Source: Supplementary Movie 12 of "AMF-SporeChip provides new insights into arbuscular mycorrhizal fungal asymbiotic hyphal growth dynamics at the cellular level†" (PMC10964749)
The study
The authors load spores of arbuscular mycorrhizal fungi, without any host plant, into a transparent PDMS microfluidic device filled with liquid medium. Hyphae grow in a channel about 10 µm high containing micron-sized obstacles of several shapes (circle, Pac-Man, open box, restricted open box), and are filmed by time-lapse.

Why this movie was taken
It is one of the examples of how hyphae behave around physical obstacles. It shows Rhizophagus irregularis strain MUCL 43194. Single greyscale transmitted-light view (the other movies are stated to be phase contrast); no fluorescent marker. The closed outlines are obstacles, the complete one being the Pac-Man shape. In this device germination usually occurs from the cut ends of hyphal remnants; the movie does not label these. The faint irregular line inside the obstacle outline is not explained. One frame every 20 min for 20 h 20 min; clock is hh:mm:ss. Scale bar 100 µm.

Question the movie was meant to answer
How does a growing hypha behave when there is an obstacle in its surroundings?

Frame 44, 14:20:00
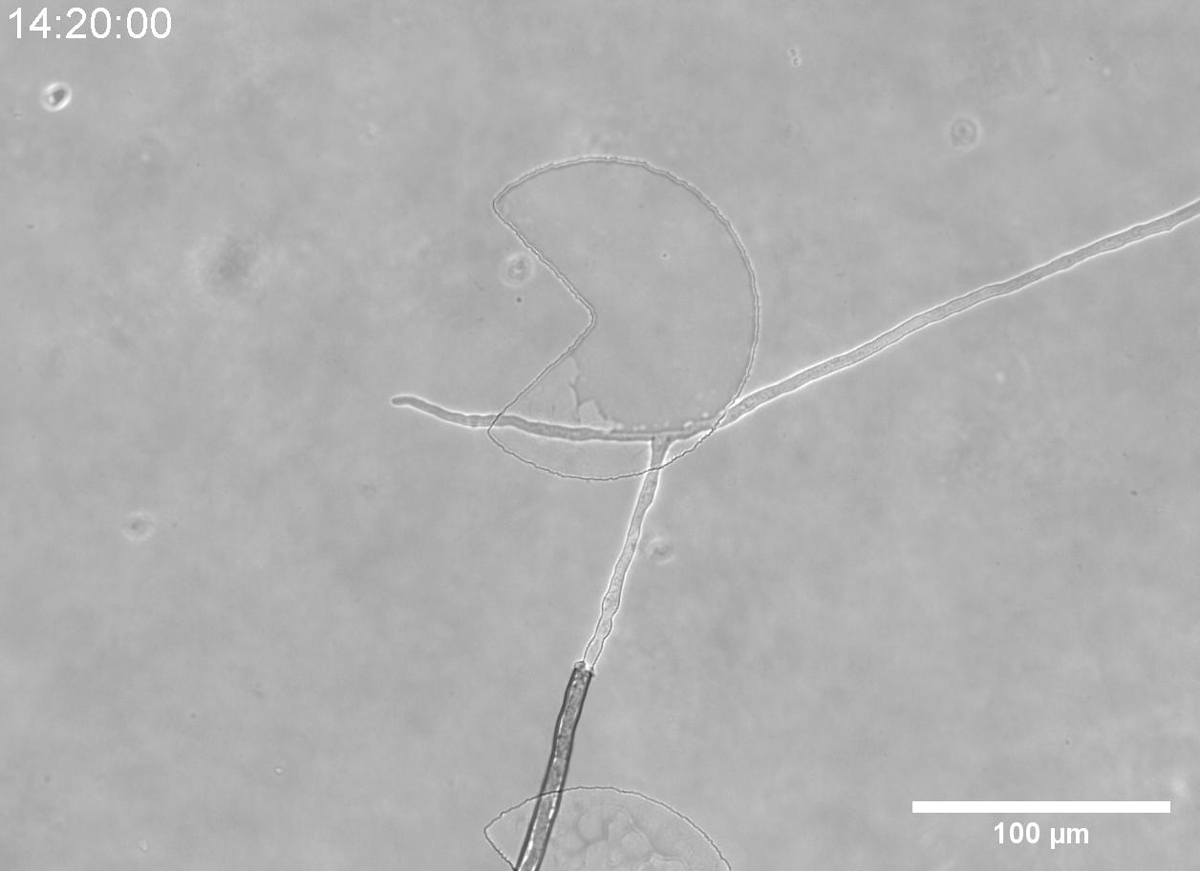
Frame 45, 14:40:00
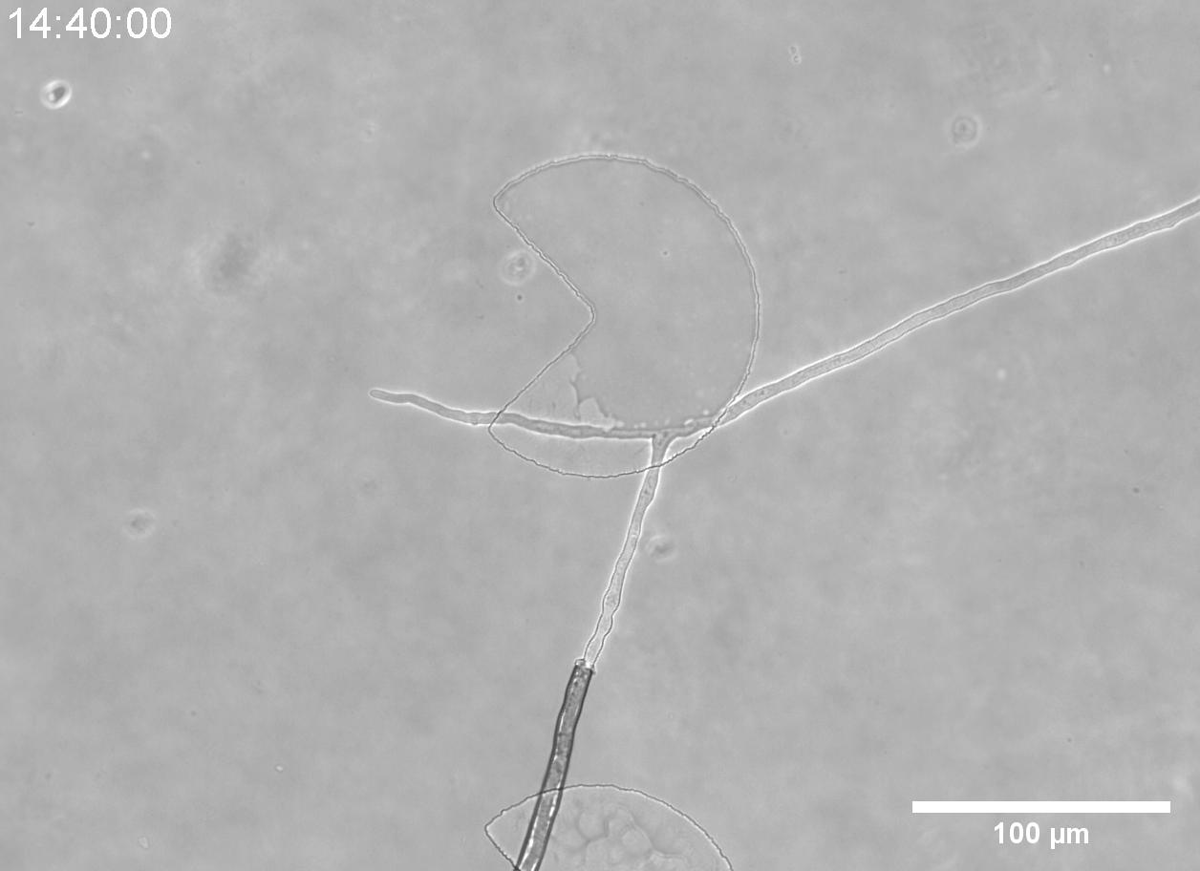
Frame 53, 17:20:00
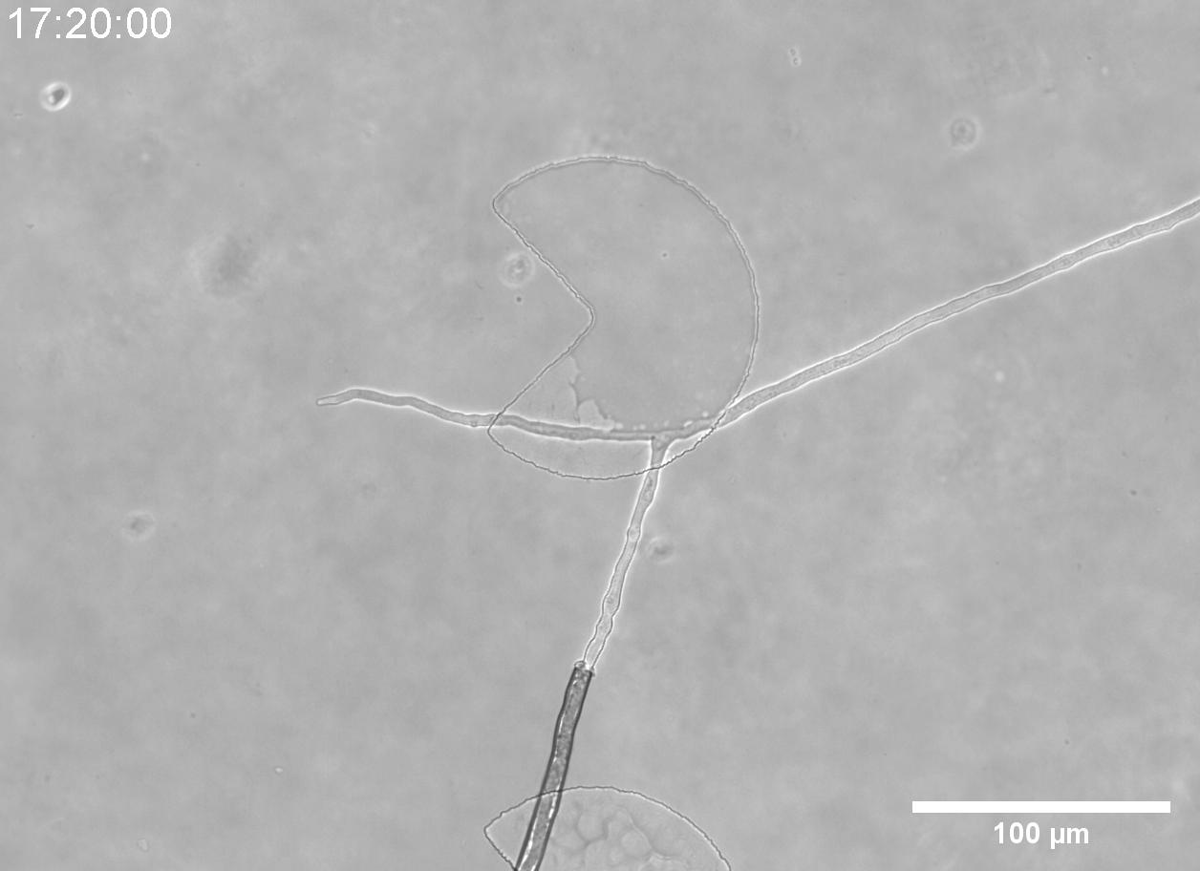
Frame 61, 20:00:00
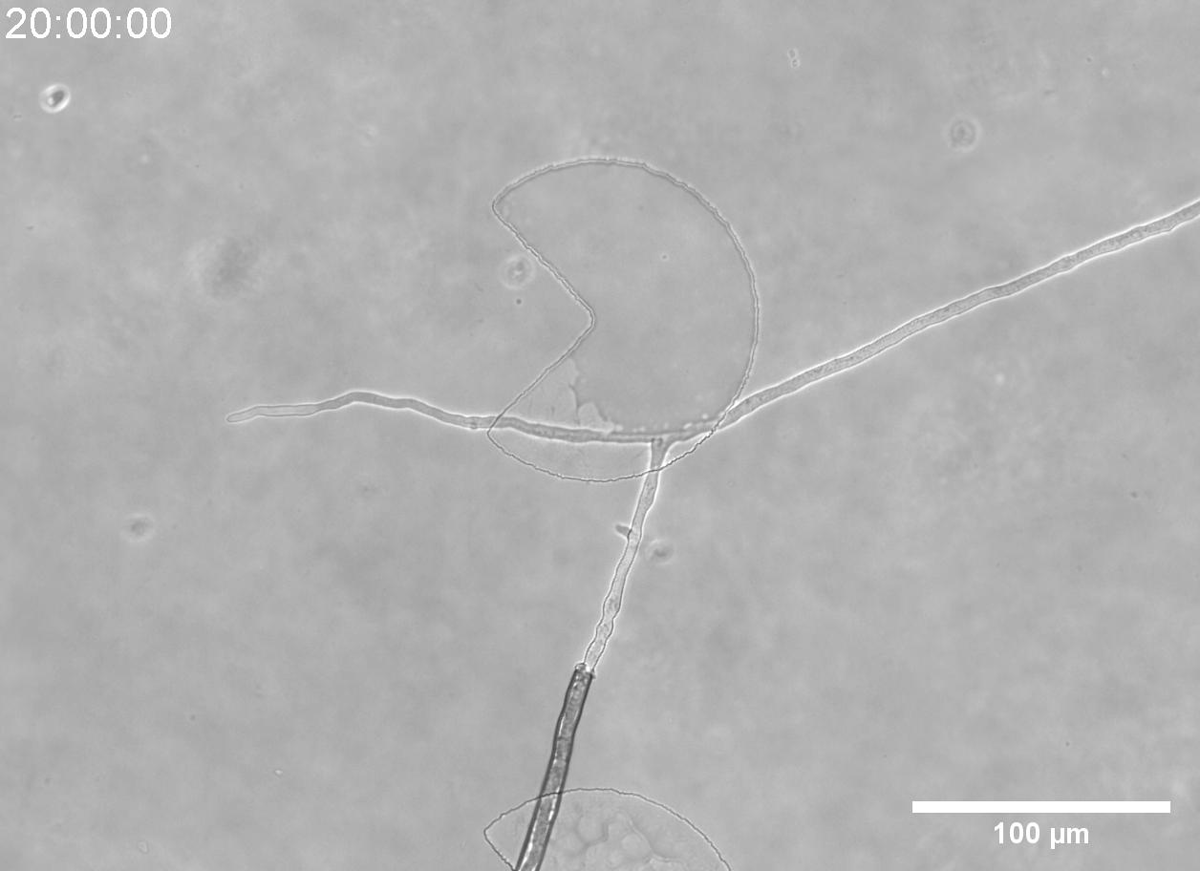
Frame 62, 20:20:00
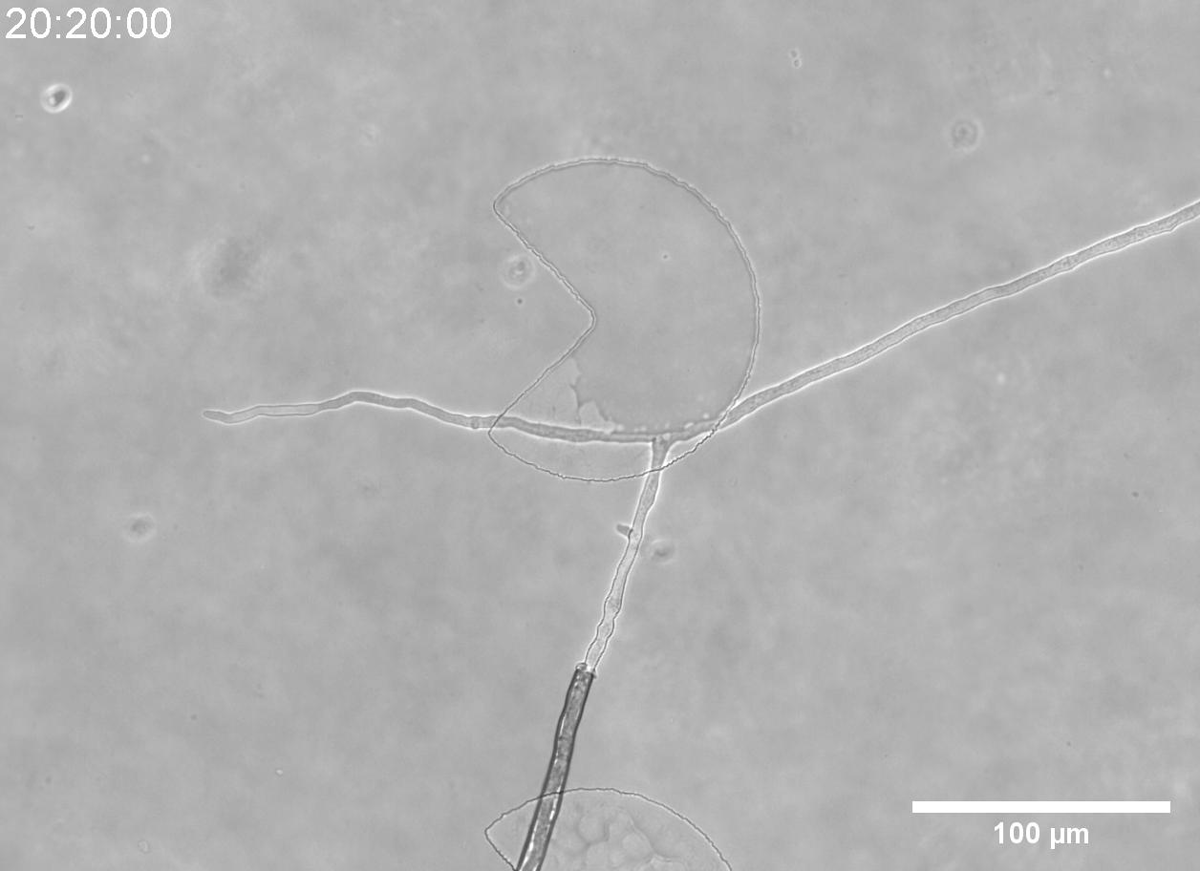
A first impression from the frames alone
A lateral bud breaks out almost exactly where the apex stood at the start of filming. Seen: one stem wall bulges slightly by 17:20, and a bud is clear from 18:40 (about 6 µm long by 20:00). It sits at nearly the same place as the frame 1 apex. It lies outside the pillar, many hours after that wall was laid down. Inference: a place where the tip grew slowly or rested may keep a wall or polarity mark that can reopen later as a branch. The hypha grew slowest around the start of the movie (about 0.14 µm/min), which fits this idea. Alternatives: coincidence, or a local cue from the small immobile particle about 10 µm beside the stem, which was there from frame 1.

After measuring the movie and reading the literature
Late side bud near the tip's starting position
One side bud really does appear late on an older stretch of a fungal thread, about 2 µm from where the tip stood when filming began, but the tip was not seen resting there and none of four places where tips did slow or stop made a branch, so the match is most likely coincidence.

What would settle the question could not be run: many hyphae, each branch site compared with each earlier pause against random positions, with nuclei, septa and chitin labelled. What follows rests on one bud and a handful of comparison events.

The bud is seen. After drift correction the stem wall away from the particle is flat until about 15:40, shifts outward by 0.2-0.4 µm from 16:00, and carries a clear bud from 18:40, about 6 µm long near the end. It is centred about 2.3 µm behind the frame 1 apex. The first reader saw it correctly.

The explanation is not supported. It needs the tip to have slowed or rested there. In the first 20 min the tip advanced at 0.195 µm/min, the fastest interval before it reached the pillar edge. The slow intervals came later, near 60 and 72 µm, and neither place branched. Frame 1 is only when the camera started; earlier growth is unfilmed.

Other movies agree. Two of two measurable late branches arose where the tip had passed without slowing: Movie 13 at 0.60-0.68 µm/min with a branch about 14 h later, and Movie 10 at 0.95-1.04 µm/min with a branch nearly 20 h later. Two of two true pauses gave no branch: about 4 h in Movie 13 and about 8 h in file s008, though follow-up there is only about 8 h. This refutes a strict rule, not a weak bias.

Some measurements go the other way. A random bud would lie this close to one fixed landmark only 5% of the time; with three tip positions as landmarks it is 16%, with all seven plausible ones 35%. The site was also slightly swollen long before budding (about 3.6 against 2.9-3.1 µm), although larger swellings stayed silent.

Rivals are no stronger. Branches in Movies 13 and 14 lie outside a bend, but this stem has no curvature peak at the bud. The particle is on the opposite side. Internal causes are untested.

I commit to ordinary delayed lateral branching at a coincidental position, about 80%, as inference. The source presents this movie only as hit-and-split and reports lateral branching elsewhere. The nearest paper opened, on Podospora, already describes lateral branches anywhere behind the tip, with curvature rather than pauses guiding them. Only one unreported instance is new.

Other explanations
1. Pause or wall mark at the frame 1 apex. For: 2.3 µm offset (p = 0.05 for one landmark); early slight swelling with a narrower stretch beyond. Against: no pause seen there; 0 of 4 filmed slow points branched; 0 of 2 late branches elsewhere lie at a pause; larger swellings are silent. About 7%. A stop just before filming cannot be excluded.

2. Convex side of a bend. For: in Movies 13 and 14 a branch emerges on the outer side of a bend (2 branches); Podospora branch side follows curvature. Against: near-zero curvature at this bud (rank 0.19-0.51 along the stem). About 5% as sole cause.

3. Particle cue. For: at about 46 µm, within 4 µm along the stem. Against: bud on the opposite side. About 4%.

4. Nucleus, septum or vacuole. For: a bright round inclusion often at the site in frames 17-49. Untested: no label, no septum resolved. About 4%.

5. Drift or focus artefact: rejected, the bud persists and enlarges after drift correction.

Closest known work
Nearest: PMC10213032 (opened at passages), Podospora anserina. Same: lateral branches virtually anywhere behind the tip, first lateral without predictable location; a model that memorises a growth position for later branching. Differs: the memorised cue is curvature, not a pause; another fungus; population data.

PMC10964749 (source, opened): same movie, device and fungus; lateral branching of asymbiotic hyphae, but not this bud or a pause rule.

PMC6613077 (opened at passages): Neurospora hit-and-split and lateral branching in microfluidics; no delayed branch at a former tip position.

PMC5261818 (search result only): Aspergillus branching triggered by neutrophils.

Left as new: one unreported instance of a known behaviour.

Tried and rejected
Drift, duplicate frames or focus as source of the bud. Slowest growth at frame 1. Bend rule for this bud. Particle attraction. First Movie 10 script failed; repeated in a check, where the track is usable to frame 18 and fails after it (it jumps between fixed points), so only frames 4-18 are used, checked against the images. One frame-13 value there (0.27, then 1.45 µm/min) is a tracking slip or brief slowing about 77 µm before the branch site and is not counted. File s008 is listed as Movie 7 by order, but its length and scale bar match the Movie 9 legend, so I cite the file name. Its pause was judged by eye. Literature searches for pause-linked branch sites found none; title-and-abstract only, so absence is weak.

